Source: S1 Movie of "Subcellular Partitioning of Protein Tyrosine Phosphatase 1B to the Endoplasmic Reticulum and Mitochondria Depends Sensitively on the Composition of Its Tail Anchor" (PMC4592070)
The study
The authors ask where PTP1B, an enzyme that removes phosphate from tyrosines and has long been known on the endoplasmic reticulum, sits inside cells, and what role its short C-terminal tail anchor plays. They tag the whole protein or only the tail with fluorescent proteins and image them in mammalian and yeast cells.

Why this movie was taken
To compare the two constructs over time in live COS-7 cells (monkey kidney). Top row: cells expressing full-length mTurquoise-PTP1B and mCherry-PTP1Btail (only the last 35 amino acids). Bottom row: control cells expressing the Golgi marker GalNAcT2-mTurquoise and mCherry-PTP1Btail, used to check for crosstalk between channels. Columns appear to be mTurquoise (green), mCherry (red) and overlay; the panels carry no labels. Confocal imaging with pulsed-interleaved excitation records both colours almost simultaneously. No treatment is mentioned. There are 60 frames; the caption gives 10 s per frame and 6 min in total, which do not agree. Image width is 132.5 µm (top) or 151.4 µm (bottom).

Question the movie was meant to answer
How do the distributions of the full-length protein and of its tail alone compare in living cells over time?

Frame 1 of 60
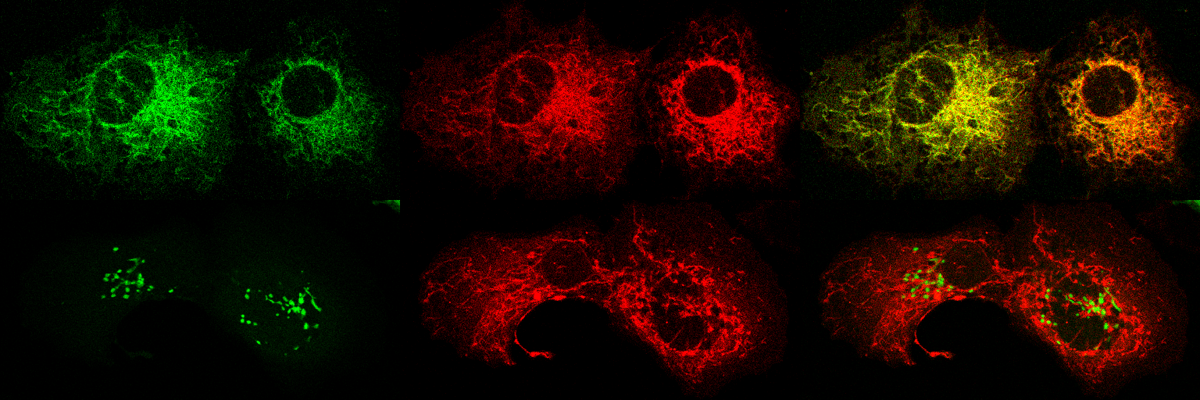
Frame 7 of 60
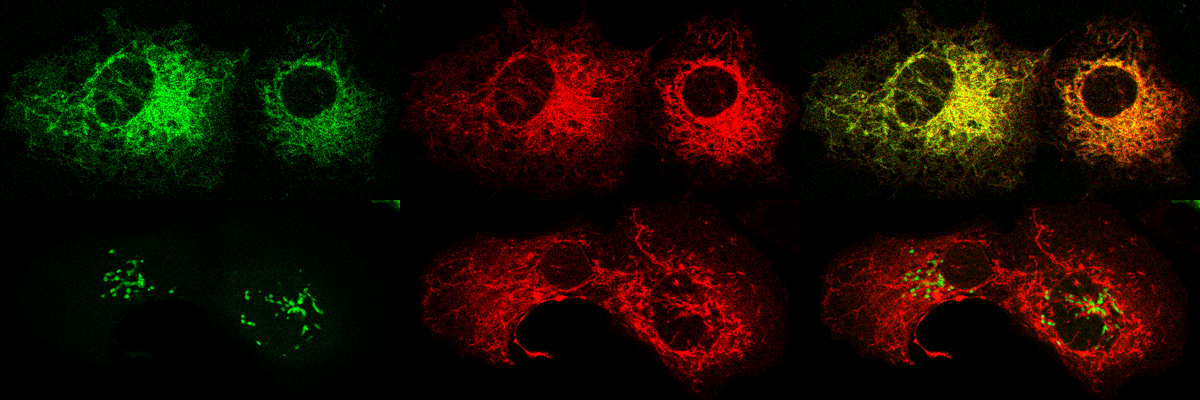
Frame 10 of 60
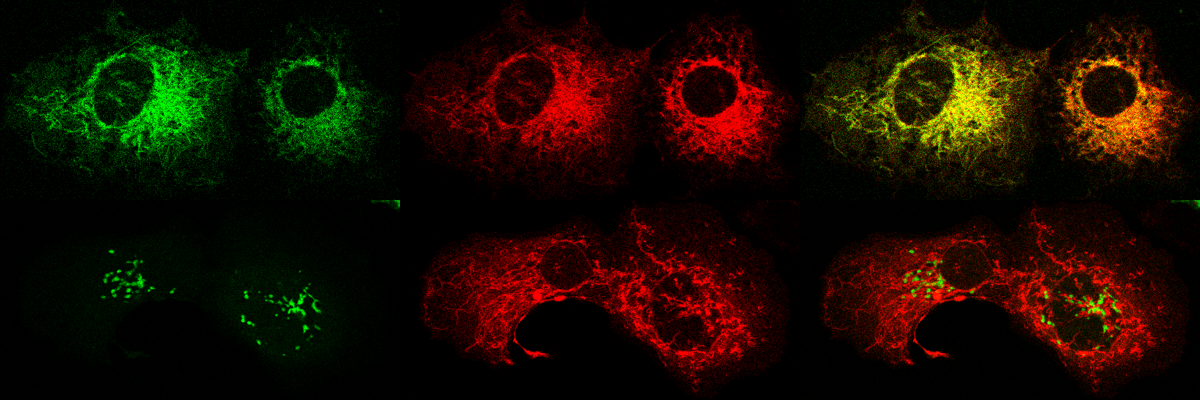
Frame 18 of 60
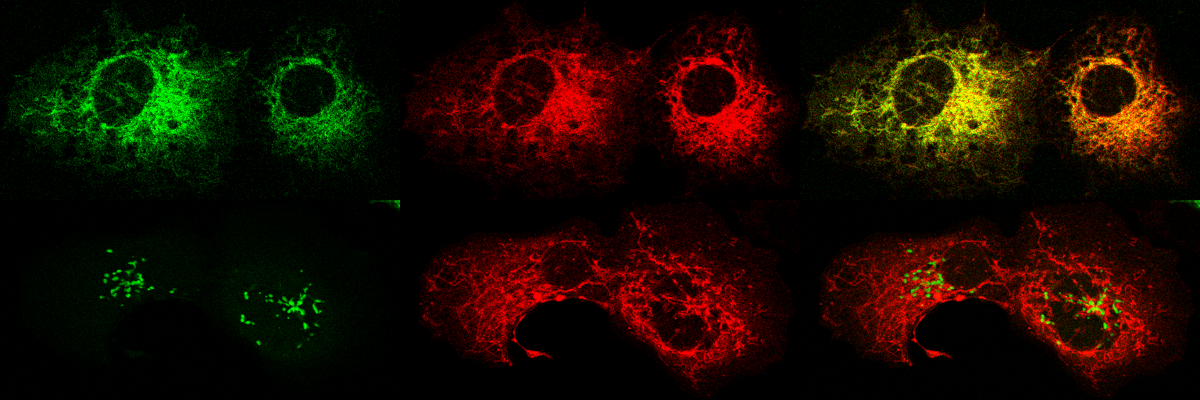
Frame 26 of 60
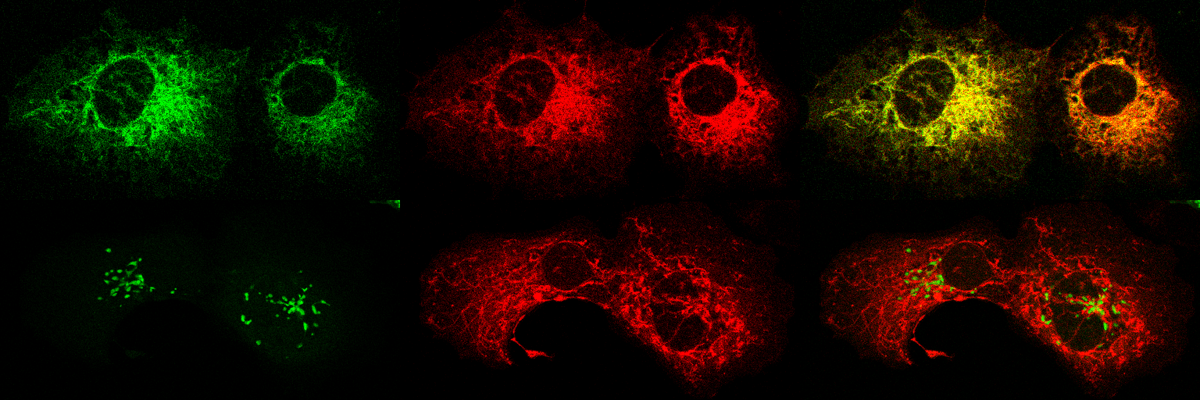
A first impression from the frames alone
One persistent thread changes from a tufted end to a hook, a fork and a single long arm on a stable shaft. The outer shaft persists while only its end is remodelled: side projections around frames 7 to 18, a hook by 26, a branched tip by 34, a fork by 42 and one long arm by 50, with small rounded bodies near the junction at the end. Such distal remodelling could be an ER tubule moving on a microtubule, or a mitochondrion extending a thin tubule and perhaps shedding small pieces. The cell has no full-length PTP1B in it, so this shows only what the tail does.

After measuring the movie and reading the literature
A branched, probably mitochondrial thread swings one arm
Near the edge of one cell a bright branched thread, most likely a mitochondrion, kept its layout while one arm swung sideways and ended longer than before, which is ordinary behaviour for this organelle.

First, what cannot be tested: this cell carries no mitochondrial, ER or microtubule marker, and there was no drug treatment. Organelle identity is therefore inferred, and cause is untested. The count is one thread, in one cell, in one optical plane.

The thread itself is real. In the right control cell a bright branched line runs from the perinuclear region toward the upper cell edge and can be followed through all 60 frames. Drift, repeated frames, saturation and bleed-through do not explain it.

The story told about it is only partly right. Its long arm is there from frame 1, pointing up. It swings from about 115 to 141 degrees and ends longer: about 10.7 um in frames 44-60 against 6.2 um in 18-24. The final lengthening holds at four of four thresholds, though weakly at the highest; the mid-movie shortening holds at three of four. Hook and branched tip are brief small twigs. The shaft persists but moves about 1.9 um and straightens, so 'stable' is too strong. Rounded bodies are present from the start and show a middle peak rather than steady build-up, so shedding is not supported.

A mitochondrion is the better of the two identities, about 85%. The arm is 4-9 times brighter than its surroundings in 12 of 12 sampled frames, and the source shows similar bright branched edge threads coinciding with Tom20 in Fig 2, S2 and S11A. S3 Fig shows the same tail construct in a tufted, branched edge thread with little luminal ER marker beside a dim ER net. Against this, some other threads in these cells have lower contrast, about 2-3. Whether the arm is a specially thin tubule is beyond the resolution.

A tether to the cell edge fails: the tip is no nearer the edge than comparable points inside the cell. Tip and edge move together early but not late, so a weak contribution of edge movement remains possible.

Other peripheral threads rearrange by eye in three of three further regions, but this arm region changes more than those by lag 50 (0.46 against 0.57-0.75). The other movie cannot test it.

In the passages read, the authors use this row only as a crosstalk control. Extending and retracting peripheral mitochondrial tubules in COS-7 cells are described with markers and mechanism in PMC7478960 and PMC10998583. Nothing substantial is left as new. The frame interval is uncertain (6 or 10 s), so no speeds are claimed.

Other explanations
1. ER tubule on a microtubule, about 10%: tail also labels ER, but dimly and as a polygonal net in S3 Fig. Not excluded without a luminal marker.
2. Other membrane or mixed contact, about 5%.
3. Within the mitochondrial reading, a specially thin tubule (nanotunnel/dynamic tubulation): about 15%. Arm cross-section integral 44-85 is below the lower shaft's 130-157 but overlaps the upper shaft's 68-91; widths 0.6-0.95 um are blur- and pixel-limited. Cannot be decided.
4. Shedding of pieces: not supported; no steady accumulation at 3 of 3 thresholds, though a middle-third rise at all three leaves transient separation possible; loss of focus would look the same.
5. Tip held or carried by the cell edge: tip-edge distance median 2.2 um against 2.5 um for in-cell points of the same arc, median rank 0.45, i.e. no preference. Tip and edge positions correlate early (rho 0.94) but not late (-0.24); five-frame differences still give rho 0.31 (overlapping windows, so p=0.02 is optimistic). A weak contribution from edge movement is not excluded.
6. Drift, splice, bleaching, bleed-through: excluded. Focus change can still affect small twigs.

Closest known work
PMC7478960 (opened), nearest: Cos-7 mitochondria extend and retract thin tubules from tip or side, driven by KIF5B on microtubules. Same cell line and kind of motion; differs in Tom20 marker, super-resolution and mechanism. Left as new here: nothing of substance, only one further example with a PTP1B tail label.
PMC10998583 (opened): COS-7 with another outer-membrane tail anchor (Omp25); tubules extend, retract or are cut. No clear cut here.
PMC3486901 (opened): mitochondrial branch points are about 96% three-way; accounts for the fork.
PMC6013701 (listing only): mitochondria change length during transport.
PMC4592070 (source, passages and figures opened); PMC4849709 (correction, opened).

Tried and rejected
Tip tethered to the edge: rejected after the comparison was redone with in-cell arc points only; the earlier comparison (1.5 um) was unfair because it counted points outside the cell. Tip-edge distance in a check discarded (bright tip defined the mask). The 91-96 against 21-22 brightness contrast is dropped as evidence because pixels were selected by brightness; replaced by a check. Earlier statement that decorrelation was within the range of other regions was wrong: at lag 50 the arm region (0.46) is below the other three (0.57-0.75), though within their range at lags 10 and 25. Steady shedding and nanotunnel calibre not supported. 'Lower right' width fit (3.6 um) failed.

